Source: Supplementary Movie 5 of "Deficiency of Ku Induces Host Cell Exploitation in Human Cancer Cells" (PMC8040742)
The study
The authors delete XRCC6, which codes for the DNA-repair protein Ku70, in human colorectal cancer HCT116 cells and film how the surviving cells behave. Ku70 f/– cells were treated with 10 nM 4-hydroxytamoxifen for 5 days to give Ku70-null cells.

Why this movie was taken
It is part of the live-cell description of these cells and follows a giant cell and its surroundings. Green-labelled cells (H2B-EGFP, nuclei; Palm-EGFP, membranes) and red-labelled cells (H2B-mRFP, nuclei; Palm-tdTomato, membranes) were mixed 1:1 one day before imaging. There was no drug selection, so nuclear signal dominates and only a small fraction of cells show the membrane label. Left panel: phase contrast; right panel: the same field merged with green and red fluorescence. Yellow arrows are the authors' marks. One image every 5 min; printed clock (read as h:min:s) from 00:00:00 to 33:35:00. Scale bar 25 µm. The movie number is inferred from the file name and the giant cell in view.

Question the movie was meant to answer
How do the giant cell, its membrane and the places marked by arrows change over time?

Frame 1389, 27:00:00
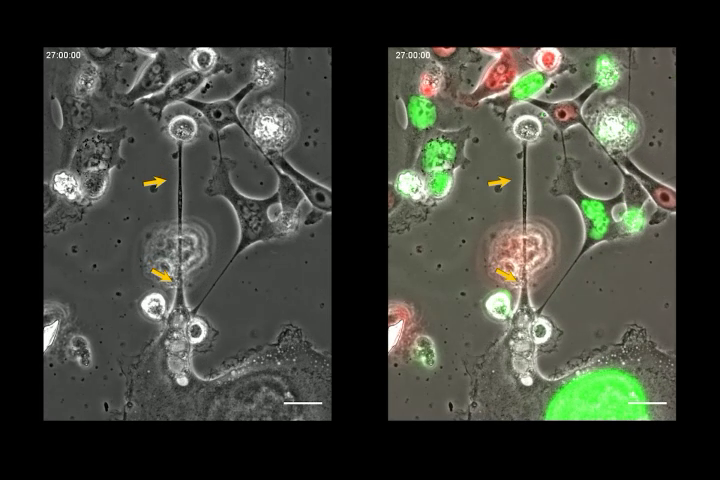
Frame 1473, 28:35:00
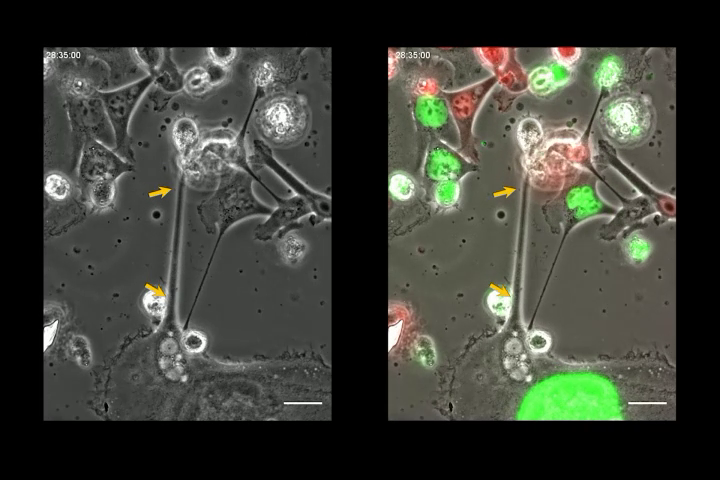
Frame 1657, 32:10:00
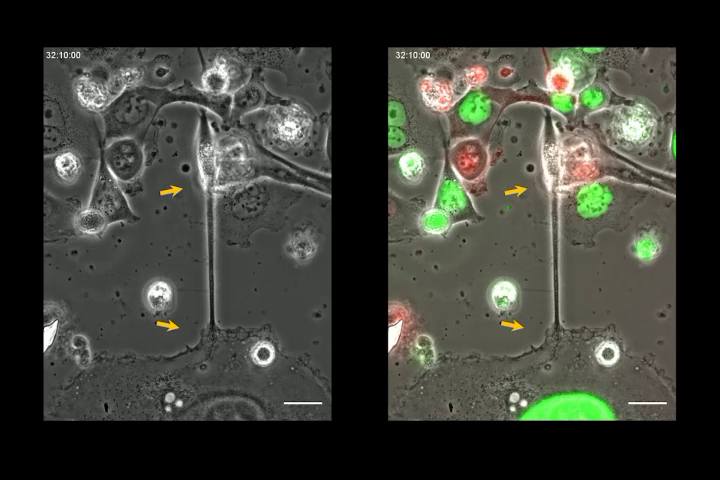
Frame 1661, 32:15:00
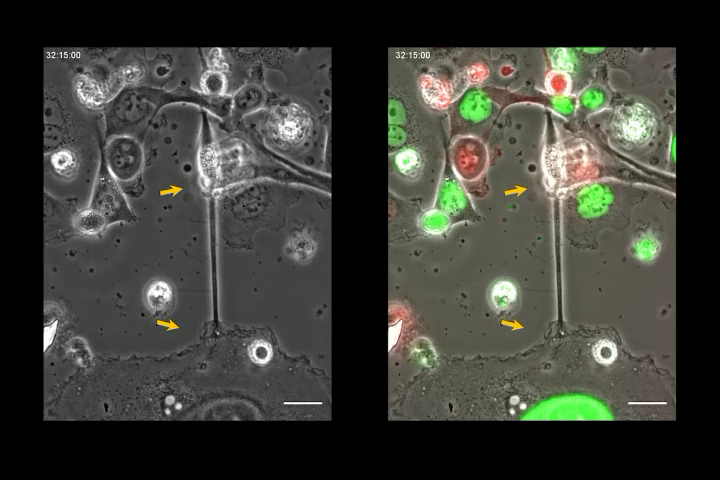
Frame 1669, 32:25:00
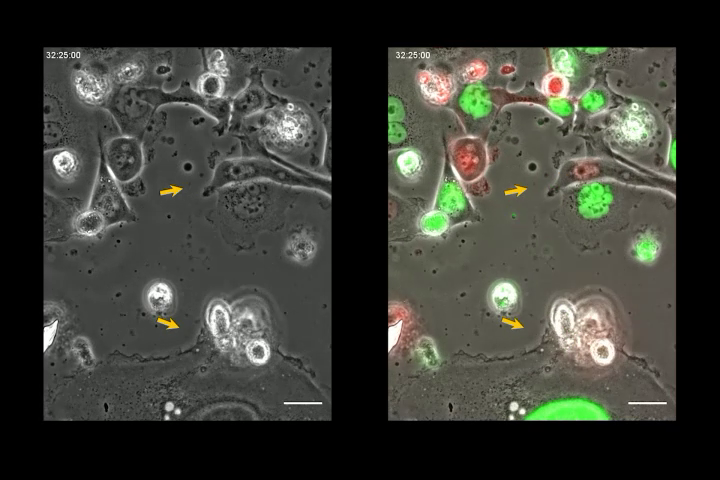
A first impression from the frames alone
A dead-cell remnant is conveyed out along the link to the pad and later hauled back. Seen: the mRFP-labelled remnant leaves the stalk base, lies across the link at 26:50-27:00, reaches the pad end by 27:50 (about 60 µm, mostly in 40 minutes), and returns to the giant's edge with the recoiling pad at 32:25. Round cells at the base hardly follow. Its outward ride overlaps the period of outward cytoplasmic flow. Inference: surface adhesion coupled to membrane flow or to pulling by neighbours. Corpse transport along a thin cell extension is unusual and bears on how these cells handle dead neighbours.

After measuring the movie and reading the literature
Dead cell carried along a giant cell's arm
In one filmed event, a dead-cell remnant moved about 65 µm out along a thin arm of a giant cancer cell in about 80 minutes and snapped back with the arm's tip four hours later; what moved it outward was not tested.

The cause of the outward ride was not tested: the movie resolves neither membrane flow, height nor attachment. What is seen is one event, in one movie.

A red-labelled cell beside a Ku70-deficient giant cell appears to lyse at about 04:40, leaving a large, blurred remnant. Its tracked red signal leaves the stalk base of the giant's thin link at 26:45 and reaches the pad by about 28:05, roughly 66 µm away; 46 µm of that falls between 27:10 and 27:50. It stays four hours. Between 32:15 and 32:20 it and the pad jump 84 µm back. Static debris does not move. The first reader's numbers are close; the return is one time point earlier than stated.

The reader suggested membrane flow or pulling by neighbours. The visible bulge of vacuoles had reached the pad by about frame 1369 (by eye; automatic tracking failed) while the remnant barely moved, so that visible flow does not accompany the ride. Neighbours fit somewhat better. A green cell's tail touches the remnant until about frame 1369, and the remnant slides sideways as the tail thins. Its shoulder overlaps that cell's lamella from about frame 1411 and a red cell's process by 1429, and it then shifts towards the red cell. An earlier 35 µm move in 15 minutes happened without the link.

Several measurements go against a simple neighbour pull. The speed-up starts at frames 1405-1408, slightly before visible contact; the first part of the ride has no visible contact; and a small dark particle beside the link rises in parallel by 46 µm, untouched by any neighbour, then stops near the pad. It may be tethered, moved by fluid, or carried by the link surface. Loose particles were too few to decide, and two small samples away from the link drifted the same way. I give neighbours about 50%, surface conveyance 20%, local flow 20%.

The return is clearer: pad, shortening link and remnant move together, as recoil of something stuck to the pad would look. The remnant then moved 44 µm over the giant; engulfment cannot be judged.

No similar ride was seen in coarse views of four movies; Movie 2 was opened but not viewed. The source paper, the only one opened, reports bodies moving inside protrusions, not this remnant. Surface transport on protrusions and force on corpses are known kinds of event from abstracts. This is a real single event with an open cause, of modest interest.

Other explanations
1. Conveyance by the giant's own surface (membrane or cortical flow along the link), about 20%. For: the path follows the link; the particle beside it moves the same way at similar speed; no neighbour contact in the first part. Against: little outward motion while the vacuole bulge passed (by eye); the particle is beside, not on, the link. Membrane flow was not measurable (a check failed).
2. Local medium flow moving loose bodies, about 20%. For: the particle co-moves without visible attachment. Against: substrate specks stay and the remnant then holds for four hours. Loose particles showed no consistent drift, but they were too few to exclude it, and two windows away from the link gave an outward mean: frames 1300-1375, dy -7.8±2.4 px per step, n=9; frames 1405-1445, dy -7.2±2.7, n=5. Those few tracks may include specks on moving cells.
3. A living cell that crawls, or an unidentified cause, about 10%. Against crawling: it appears to lyse at about 04:40 with diffuse red afterwards (stills only; death was not stained and the identity from 04:40 to 20:40 was followed by eye).
4. Stage drift or splice, under 1%.

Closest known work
The only paper opened is the source, PMC8040742: same movie, but its cargo is intracellular bodies moving inward. What is left as new against it is one extracellular remnant moving outward along the link and back.
Abstracts only, not opened:
- PMC2518865: virus particles move on filopodia and retraction fibres. Same in surface cargo on a thin protrusion; differs in scale and is retrograde.
- PMC6334941: theory of solid bodies inside membrane tethers; here the cargo is outside.
- PMC13522565: epithelial cells transmit force to apoptotic cells in zebrafish; differs in engulfment and no thin link.
- PMC6176212: review naming apoptotic bodies and nanotubes among transport routes.
A recalled lead, epithelial arms pushing apoptotic cells in early embryos, was searched for by title and not found. Priority is therefore not established.

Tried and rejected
First centroid run: wrong start, discarded. Link kymograph: path finder jumped and the arrow intruded, so no flow speed inside the link. Automatic bulge tracking failed twice (a check followed the yellow arrow, a check unstable), so bulge timing is by eye. Debris drift: few particles, median about zero in a check, but outward means in two small samples; it neither proves nor excludes local flow.

